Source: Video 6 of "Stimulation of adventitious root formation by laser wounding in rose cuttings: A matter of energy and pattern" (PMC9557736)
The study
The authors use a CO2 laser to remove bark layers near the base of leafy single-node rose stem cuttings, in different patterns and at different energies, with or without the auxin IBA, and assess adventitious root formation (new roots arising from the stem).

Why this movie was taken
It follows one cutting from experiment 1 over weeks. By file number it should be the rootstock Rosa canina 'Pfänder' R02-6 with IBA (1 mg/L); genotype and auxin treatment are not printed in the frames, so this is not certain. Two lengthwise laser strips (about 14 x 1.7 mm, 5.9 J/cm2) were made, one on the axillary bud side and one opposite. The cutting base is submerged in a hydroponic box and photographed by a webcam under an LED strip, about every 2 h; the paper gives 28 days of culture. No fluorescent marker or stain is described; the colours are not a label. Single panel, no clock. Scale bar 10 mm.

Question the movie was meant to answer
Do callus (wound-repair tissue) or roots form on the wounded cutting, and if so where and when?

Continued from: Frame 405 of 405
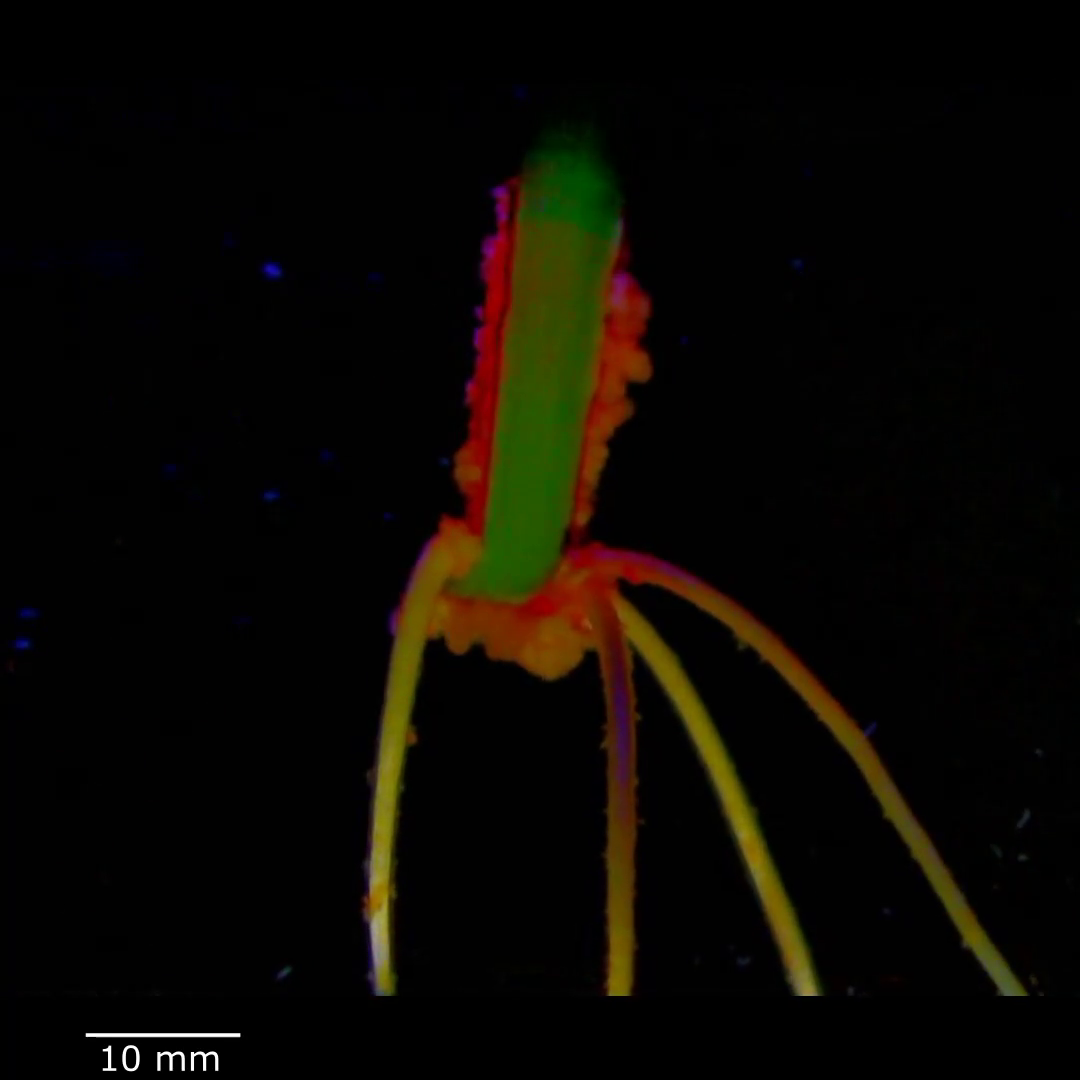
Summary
The leafy cutting, which has no roots at first, closes its wounds with callus and then organises new root meristems. In petunia cuttings, auxin transported to the base starts this and helps make the base a sugar sink (PMC4814496); here those steps are hidden. Each photograph is held for one or two frames, so the 405 frames hold about 230 photographs. At about 2 h each that is some 19 days. If the culture lasted the stated 28 days, the skip at frame 28 would be about nine days, but this is an inference. Lengths rest on the printed bar, against which the strips measure about 24 mm, not 14, so true sizes may be smaller.

No regeneration shows through frame 27 (about day 1). Basal callus is present at frame 28 and widens slowly. A dull ridge on one strip recedes while pale points appear at its foot and the opposite strip thickens. By frame 205 (about 8 days after frame 28) callus nodules bead both strips, and they keep enlarging to the end. The first root emerges near frame 226 (about 9 days after frame 28) and accelerates to about 14 mm per day; two more from the same callus lobe follow by frame 269. A fourth is evident on the opposite flank by frame 325 (about 14 days after frame 28). All four curve or grow downward and leave view by frame 405.

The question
The movie answers it partly. It shows clearly that both callus and roots form. Callus grows at the basal cut (from frame 28; frame 111) and along both laser strips (first hints by frame 142, clear by 205, larger at 325). Four adventitious roots form: three from the callus lobe below one strip (frames 254 and 269) and one at the lower end of the opposite strip (frames 325 and 334). The middle and upper strips carry callus but no confirmed root.

It does not show whether laser wound or basal cut triggered the roots, because they arise where the two nearly meet. Genotype and IBA are not confirmed, no unwounded control is shown, and time since cutting is insecure after frame 28.

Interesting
1. Callus forms along the full strips, but roots arise only at their lower ends (frame 405). In another cutting of this study (Video 8) roots break out all along the wounded flanks, and in a third (Video 7) they come from the base, so strips can root under some conditions. In later work on the same rootstock, roots formed in the basal section with or without a laser strip (PMC11682910). Strip rooting may need more auxin, sugar or a deeper wound than this cutting had. I am confident of the pattern but not the cause. Strips ending at different heights and depths above the cut, with auxin measurements and serial sections, would test this.

2. The two flanks differ: the one with three earlier roots also carries bulkier strip callus, and the other roots about four days later by photograph count (frames 254, 325, 405). Bud position could explain this: roots tended to form on the leaf-bud side in the later study (PMC11682910), but the bud side is not marked here. My confidence in any link is low with one cutting. Replicates with the bud side recorded, bud removal and sugar tracing would test it.

3. Clumps on the fourth root stop moving once a few millimetres behind its advancing tip (frames 369 and 405), suggesting a short apical elongation zone. I am moderately confident, since clumps could slip. Tracking ink marks on the root, with cell-length profiles, would test it.

